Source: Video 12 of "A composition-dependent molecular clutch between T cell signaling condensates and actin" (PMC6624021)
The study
The authors examine how LAT condensates, clusters of signalling proteins at the plasma membrane of activated T cells, interact with actin networks. They use purified proteins on supported lipid bilayers and live Jurkat T cells.

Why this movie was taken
It belongs to a test of whether formin activity affects the composition of LAT condensates. Formins are actin assembly proteins; earlier work reported that they generate concentric actin arcs at the contact. A live Jurkat T cell was treated with the formin inhibitor SMIFH2 for 5 min before activation on a bilayer coated with ICAM-1 and OKT3 (an antibody against the T cell receptor complex). A DMSO-treated control is in a separate movie. Single merged panel, TIRF microscopy, so only the cell surface next to the bilayer is seen. Magenta: LAT-mCherry. Green: Nck-sfGFP, an adaptor protein; overlap looks whitish. The paper calls the centre of the contact the cSMAC. One frame every 5 s; printed clock 0 to 300 s. Field about 27 x 27 µm; scale bar 5 µm.

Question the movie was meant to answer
In a cell treated with SMIFH2, where are LAT and Nck over time, and how does the Nck signal in LAT condensates compare at different positions in the contact?

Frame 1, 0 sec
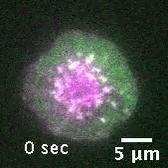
The T cell has already spread on the bilayer and gathered most of its LAT in the middle of the contact, so clock 0 is not first touch. OKT3 engages the T cell receptor. From other work, the kinase ZAP-70 then phosphorylates LAT, whose phosphotyrosines recruit Grb2 and Gads–SLP-76. Nck binds phosphorylated SLP-76 and brings in WASP-family proteins that drive Arp2/3 actin assembly, so Nck can couple a condensate to actin. Condensates normally form toward the edge and ride inward, first on retrograde actin flow, then with contracting actomyosin arcs, to the cSMAC. SMIFH2 should remove formin-built arcs, testing whether they affect which partners LAT keeps on the way; it can also inhibit some myosins.

Here LAT fills a central zone roughly 8 µm wide within a contact of about 19 µm. Condensates along its rim and just outside carry both proteins, while LAT in the interior has much less Nck relative to it. Composition therefore already differs with position despite the drug, although one frame cannot show whether central LAT lost Nck or never had much. Nck is also diffuse in the outer contact, strongest along one flank, probably a cytosolic pool near the membrane, where close adhesion would also raise the TIRF signal.

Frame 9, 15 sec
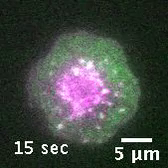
With SMIFH2 present, the T cell still nucleates new LAT condensates in the outer contact and draws others toward the cSMAC. One brightens from about 5 s near the cell edge, on the side away from the Nck-rich flank, and already creeps inward by about half a micrometre in 10 s. Another, near the opposite edge, travels inward by a similar distance. All the new ones carry Nck along with LAT. Rim condensates also draw in slightly, beyond the small shift of the whole cell. Roughly 0.05 µm/s is compatible with actin flow built by Arp2/3, which the drug should largely spare, but actin is not imaged here.

As rim condensates crowd against the central LAT, several no longer stand out as Nck-rich, notably along the side away from the diffuse Nck, where their Nck signal falls by roughly 15% while LAT hardly changes. This hints that Nck leaves after arrival, perhaps with SLP-76 or as phosphotyrosines are removed. Mixing with LAT already there, or brightness swinging between frames, could add to it.

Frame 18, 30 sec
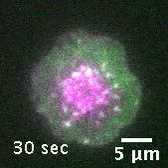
The T cell is pulling its LAT inward from several sides. The central mass narrows from about 8.3 to 7.7 µm and condensates on its rim move in with it. The condensate on the side away from the Nck-rich flank travels about 1 µm inward, as do several on that flank. At about 0.05–0.1 µm/s, beyond the cell's slight drift, transport clearly continues with SMIFH2. Arp2/3-driven flow, perhaps with residual myosin pulling, probably suffices.

Composition follows position, and time spent at the rim seems to matter too. The inbound condensates still carry plenty of Nck, and another brightens with both proteins close to the cell edge. By contrast, a condensate docked on the rim beside the Nck-rich flank loses about a fifth of its Nck signal between 15 and 30 s while its LAT holds, and rim condensates on the opposite side dim in Nck as well. Merging with Nck-poor LAT would not lower the Nck signal itself, so Nck is probably leaving these docked condensates over tens of seconds. It is not uniform: condensates on the upper rim stay bright in Nck throughout. In Jurkat cells on antibody-coated glass, SLP-76 and Nck leave LAT clusters faster than Grb2 does (PMC6336795), which fits this.

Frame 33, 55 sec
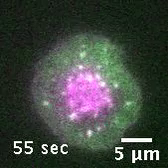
The T cell keeps delivering condensates to the cSMAC from all around the contact, so inward transport persists with SMIFH2. Four condensates that start near the cell edge move steadily inward by about 1.4–2.2 µm in 25 s, the fastest near 0.09 µm/s. They are carried well beyond the cell's drift and keep plenty of Nck. Those along the Nck-rich flank close up against the central LAT, which stays about 7.6 µm wide.

The condensate coming in on the side away from that flank now reaches the border of the dense LAT, around 50 s. Nck looks weaker relative to LAT there from then on, but its Nck signal dips only briefly and is back within about 5% of its earlier level by 55 s, while LAT in the membrane around it rises by more than a third. Most of the shift therefore comes from entering LAT-rich, Nck-poor membrane, and it does not show that Nck has left; compression also blurs colour over about 0.7 µm, so a small condensate borrows the ratio of its surroundings. Several flank condensates shift similarly as they dock, whereas two at the rim still carry appreciable Nck. Arrival alone does not strip Nck, which fits a slower release after docking.

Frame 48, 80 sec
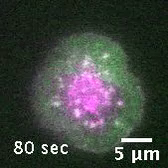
The T cell keeps hauling condensates toward the cSMAC, and several become relatively Nck-poor before they arrive. Those on opposite flanks, and pairs at the other two sides, move inward by about 1.1–1.5 µm in 25 s (roughly 0.05 µm/s), more than the cell's slight drift. One on the Nck-rich flank starts with strong Nck, then loses about a quarter of its Nck signal from 60 to 75 s while its LAT stays level, still nearly 2 µm outside the dense LAT. Some Nck probably leaves it, perhaps with SLP-76, but diffuse Nck around it falls too and part of the signal is back at 80 s, so the loss is modest. A group opposite the upper flank breaks into pieces as it closes in; it fades in both proteins against the spreading LAT haze, so a selective Nck loss cannot be separated there.

Position alone does not set the composition: the condensate on the Nck-poor side stays well mixed about 2 µm out, and one docked at the rim retains visible Nck. Meanwhile a condensate rich in both proteins brightens in the outer Nck-rich region, so assembly also continues with SMIFH2.

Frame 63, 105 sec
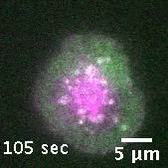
The T cell keeps feeding its cSMAC with SMIFH2 present, and Nck again falls relative to LAT before the condensates merge. The condensate on the Nck-poor side, still well mixed at 80 s, moves in by about 1.2 µm and looks LAT-richer from about 85 s, at first some 1.5 µm short of the dense central LAT. Its Nck signal drops by only about 5% over the interval while LAT at the same spot rises by about 20%. The lower ratio therefore comes mainly from LAT, either recruited to the condensate or belonging to the haze it enters, and Nck release need not have begun. Condensates from the other sides travel up to 1.5 µm (about 0.06 µm/s), and several fuse with the cSMAC rim as LAT-rich bumps.

Assembly continues too. By 90 s a Nck-rich condensate has appeared near the edge on the Nck-rich side and moves inward by nearly 1 µm, while the one in the outer Nck-rich region becomes a pair, by splitting or by a neighbour forming. Young outer condensates thus hold more Nck per LAT than older inner ones in the drug, although the completeness of formin inhibition is unknown.

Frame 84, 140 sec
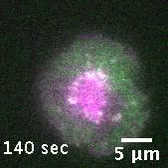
The T cell is clearing its outer contact of condensates and packing them into a tighter cSMAC while SMIFH2 is present. Central LAT plus its docked condensates narrows from nearly 9 to about 7 µm across one axis, while the other stays near 9 µm, so the cSMAC becomes elongated. The pair from the Nck-rich region moves in by roughly 2 µm (about 0.06 µm/s) and docks by 135 s, while the edge condensate below it covers a similar distance but remains about 2.5 µm short. Only faint Nck-bearing spots remain farther out, and bright outer condensates are less than half as numerous as in the first minute, so new assembly is probably slowing.

The pair keeps its full Nck signal right up to the rim; it becomes pinker on docking because LAT around it rises by about a fifth. Docked condensates can therefore still be Nck-loaded. The trailing condensate dims by about a fifth in both proteins between 130 and 140 s, which suggests partial disassembly more than selective Nck loss. The condensate from the Nck-poor side docks with its Nck signal about 15% higher than at 120–125 s, so Nck remained bound there or was recruited again. The interior stays LAT-dominated.

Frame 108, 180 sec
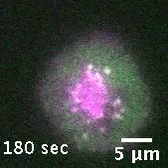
The T cell keeps assembling condensates and supplying its cSMAC with SMIFH2, but only a few bright ones are present at a time. A faint spot in the Nck-rich outer contact strengthens in both proteins together while moving inward nearly 2 µm in 40 s (about 0.05 µm/s). A lower condensate on that flank travels roughly 2.5 µm, and fresh spots appear in the outer contact below the cSMAC.

Composition near the border is variable. One condensate on the Nck-poor side carries clear Nck through 170 s and looks LAT-dominated at 180 s as it reaches central LAT, but a single time point cannot show a lasting loss. The upper arrival, by contrast, retains its Nck close to the cSMAC tip. The earlier trailing condensate stalls about 2 µm out; its Nck signal dips by about a fifth at 160 s and recovers by 170 s. Nck could exchange that fast, but a swing this brief is as likely to be intensity fluctuation. Its stall beside moving neighbours suggests uneven local coupling to actin.

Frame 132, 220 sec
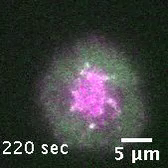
The T cell keeps gathering condensates toward its cSMAC with SMIFH2 present, and neighbours at similar distances still differ in Nck content. Below the cSMAC, a faint spot brightens in both proteins, mostly by 200 s, and moves inward about 1.7 µm in 40 s (about 0.04 µm/s), keeping its Nck to within about 1.5 µm of the dense LAT. The pinker condensate beside it fades in both proteins into LAT-rich haze by 220 s. Age or local phosphorylation probably matters as well as position.

The long-stalled condensate moves in by about 1 µm and joins the lower flank condensate in a chain reaching the cSMAC. It looks whitish through 210 s and pinker at 220 s, so one frame only hints at Nck loss. The upper arrival docks around 200 s still Nck-bearing, then becomes less distinct, while a new Nck-rich spot appears beyond the cSMAC tip.

The diffuse Nck pool evens out across the contact: the Nck-rich flank, about 40% above the opposite side at 180 s, is only about 15% above it by 220 s. Stray light from a bright object outside the cell adds to the flank briefly at 185–190 s, but the field beyond the cell was dark before that, so the earlier asymmetry belonged to the cell, as cytosolic Nck or closer adhesion there.

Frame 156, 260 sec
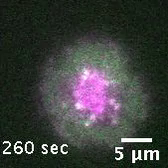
The T cell keeps moving condensates toward its cSMAC with SMIFH2 present, though unevenly. The condensate below the cSMAC is whitish through 225 s, turns pinker from about 230 s while still outside the dense LAT, and has moved inward about 1.4 µm by 260 s (roughly 0.035 µm/s). Its Nck signal falls by about a fifth with LAT at the same level, which fits some Nck leaving, but it also stands out less in LAT as it enters the haze, so the loss may not be selective. A fainter, Nck-rich spot appears behind it by 240 s and follows inward, so a probably younger condensate again holds more Nck per LAT than its inner neighbour.

Docking alone does not strip Nck. The Nck-bearing spot beyond the cSMAC tip moves in about 1 µm and stays whitish on the rim, and a condensate on the lower rim opposite the flank chain brightens from about 225–230 s, mostly in Nck, and stays so through 260 s. Local phosphorylation may sustain or renew Nck binding there, or small condensates may be joining.

The flank chain does not merge: its condensates hardly advance and a gap reopens beside the cSMAC, suggesting weak local coupling to flow. They look mixed again in several frames, so the pinker look at 220 s was not a lasting Nck loss.

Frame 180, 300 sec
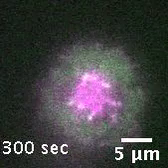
The T cell is still delivering condensates to its cSMAC at the end of the recording in SMIFH2, and several are now joining its rim. On the Nck-poor side, a faint mixed condensate travels inward about 1 µm (roughly 0.03 µm/s) and reaches the rim still carrying Nck. Below the cSMAC, the pinker condensate blends into central LAT and the Nck-rich one behind it closes in by about 1.2 µm, becoming the bright tip of a LAT-rich projection.

Rim composition stays variable. A condensate on the upper flank brightens in both proteins from about 265 s, whereas the lower-rim condensate that brightened earlier loses about 15% of its Nck signal by 300 s while LAT there holds. That fall is visible from 285 s, before haze is added at 295–300 s, so Nck probably leaves a docked condensate slowly. The flank chain hardly moves, but LAT now bridges its gap to the cSMAC.

Overall, inward transport persists with the drug, and the cSMAC interior keeps the same low Nck-to-LAT ratio from start to finish. Nck probably leaves mainly after docking and at different rates; whether it also rebinds is not established, and one drugged cell cannot give the extent of any formin effect.

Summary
The T cell gathers LAT condensates from the outer contact into a central cluster, the cSMAC. From other work, OKT3-triggered phosphorylation of LAT recruits SLP-76 and Nck, and Nck can link condensates to Arp2/3-built actin whose flow carries them inward. At 0 s the cell, already in SMIFH2, has spread and concentrated most of its LAT in a zone nearly 9 µm wide, with Nck-bearing condensates around it. From 5 s to the final minute condensates brighten in the outer contact with both proteins and move inward, mostly at 0.05–0.09 µm/s early and about 0.03 µm/s for some late ones. Bright outer ones become scarcer: roughly ten at a time in the first minute and about four or fewer after 120 s. As they near the centre, condensates become LAT-dominated, largely because LAT around them rises; some docked ones then lose Nck over tens of seconds (10–30 and 260–300 s), while others stay Nck-bearing. The cSMAC tightens to just over 7 µm by 300 s. Assembly, transport and a low central Nck-to-LAT ratio thus persist in the drug, probably supported by Arp2/3-driven flow; actin was not imaged.

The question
LAT is concentrated in the cSMAC throughout, with smaller condensates around it. Nck is in those condensates and diffuse across the contact. Relative to LAT, Nck falls steadily with position: the cSMAC interior has about 40% of the ratio seen in the outer contact, with rim condensates in between, and this interior ratio hardly changes from 0 to 300 s. The interior is poor in Nck only relative to LAT; its Nck signal is about as strong as the outer diffuse Nck. Individual condensates show the same fall as they move in (to 50, 65–75 and 85–105 s), but only the one at 60–75 s dims clearly in Nck while its LAT stays level. The movie answers the positional question in relative terms and only partly for Nck amount: bright LAT is near display saturation, colour is blurred by compression, and Nck dims by about a quarter overall, somewhat more than LAT. The companion DMSO cell also has a lower ratio centrally than outside, so the pattern has the same direction, but its extent needs separated channels and more cells.

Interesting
1. Docked condensates differ in how fast they lose Nck. One on the rim beside the Nck-rich flank loses about 30% from 10 to 30 s with LAT steady, while one that docks at 50 s keeps most of its Nck beyond 75 s. In Jurkat cells on antibody-coated glass, SLP-76 and Nck dissociate from LAT clusters faster than Grb2 (PMC6336795), so local phosphorylation may set the pace. Confidence is moderate. Separate-channel tracking with SLP-76 and phosphotyrosine reporters would test it.

2. Neighbouring condensates move unequally: the flank chain hardly advances from 220 to 300 s while others nearby reach the rim. Local actin coupling or flow may differ, or residual myosin may act unevenly. I am fairly sure of the unequal movement, not of its cause. Imaging F-actin alongside LAT, with Arp2/3 or myosin inhibition, would separate these.

3. LAT haze around the dense cSMAC has no matching rise in Nck (105, 220 and 300 s), and is most Nck-poor on the Nck-poor side and beside the flank chain. It could be dispersed membrane LAT, LAT vesicles just above the membrane, or membrane lifting away and reducing cytosolic Nck signal. It is moderately clear, its cause unknown, and it largely sets the apparent ratio of arriving condensates. A membrane dye, varied TIRF depth and single-molecule LAT tracking would distinguish these.

